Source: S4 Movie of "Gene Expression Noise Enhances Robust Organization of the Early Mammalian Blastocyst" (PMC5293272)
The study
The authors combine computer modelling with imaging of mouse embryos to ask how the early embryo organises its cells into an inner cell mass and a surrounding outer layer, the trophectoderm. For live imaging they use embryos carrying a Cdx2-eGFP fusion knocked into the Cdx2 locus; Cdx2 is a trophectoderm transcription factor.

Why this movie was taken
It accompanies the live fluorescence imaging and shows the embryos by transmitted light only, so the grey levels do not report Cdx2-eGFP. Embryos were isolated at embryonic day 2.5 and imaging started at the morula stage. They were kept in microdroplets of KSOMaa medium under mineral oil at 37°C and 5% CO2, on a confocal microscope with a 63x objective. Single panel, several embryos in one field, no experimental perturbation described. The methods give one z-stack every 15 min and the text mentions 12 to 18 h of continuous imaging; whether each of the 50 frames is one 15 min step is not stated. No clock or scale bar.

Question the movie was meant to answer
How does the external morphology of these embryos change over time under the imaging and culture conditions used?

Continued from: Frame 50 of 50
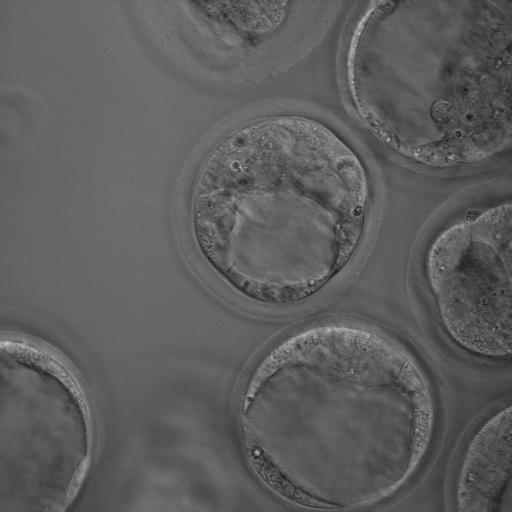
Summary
Adhesion and cortical tension probably hold the compacted blastomeres together. In mouse embryos generally, sealed outer cells then pump ions inward, water follows, and a blastocoel forms. Here only the shape changes are visible, not the transport or the lineages. Time is given by frame; if each frame is 15 min, the movie spans about 12 h. At frame 1 most embryos were compacted or nearly so, while the lower-left one and probably the lower central one already held fluid. The lower central cavity was distinct by frame 9, then grew off-centre and flattened its cap and wall by frames 31 to 37. The upper-right embryo had a sharply bounded pocket by frame 12 (about 3 h), which enlarged while its outer wall thinned. The central embryo looked solid until about frame 33, when a patch between its cells began to brighten; it showed angular pockets by frame 42, joined them by frames 44 to 45 (about 11 h), and then enlarged the cavity by roughly half in section by frame 50. The uppermost and right-edge embryos formed no clear cavity in view.

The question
The upper-right and central embryos change from compacted, notched balls into cavitated blastocysts, and the lower central and lower-left embryos keep or expand cavities they already had. Walls thin and the cell mass becomes eccentric. Outlines enlarge only modestly: the lower central embryo widens by about 6%, and the central one becomes about 16% taller, mostly after frame 37, with no change in width. Most of the change is therefore internal. Frames 1, 9, 19, 37 and 50 show the sequence, and frames 42 to 45 show the central embryo opening its cavity. The movie answers the question clearly for cavitation under these conditions, but only partly overall. Embryos are cut off by the field, start at different stages, and are seen in a shifting section. With no unimaged control, it cannot show that imaging is harmless or that development keeps its normal pace. No hatching is seen.

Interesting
1. The central embryo's cavity forms by joining pockets (frames 42 to 45), while a neighbouring pale oval stays separate. Other work on mouse embryos describes contacts fractured by fluid into many microlumens that coarsen into one cavity [PMC8445475], and fluid pockets that coalesce at the base of trophectoderm cells [PMC6912163]. I am fairly confident of the merger, less so that the oval is fluid. Membrane labelling, an extracellular dye and faster z-stacks would test it.

2. The lower central embryo's cavity comes to fill most of its section while its outer width grows only slightly. Cells may be displaced out of plane, or may lose volume to the cavity. My confidence is low, because the section shifts. Segmenting cell, cavity and embryo volumes in 3D, with ouabain to block the sodium pump, would separate these.

3. The upper-right embryo carries round bodies along its cell mass, with one at the cavity edge from about frame 34 to the end. They could be apoptotic cells, a minority of which are extruded into the cavity in mouse blastocysts [PMC8085119], or vesicles, perhaps increased by light exposure. I am unsure which. A live caspase reporter, compared with unimaged siblings, would tell.

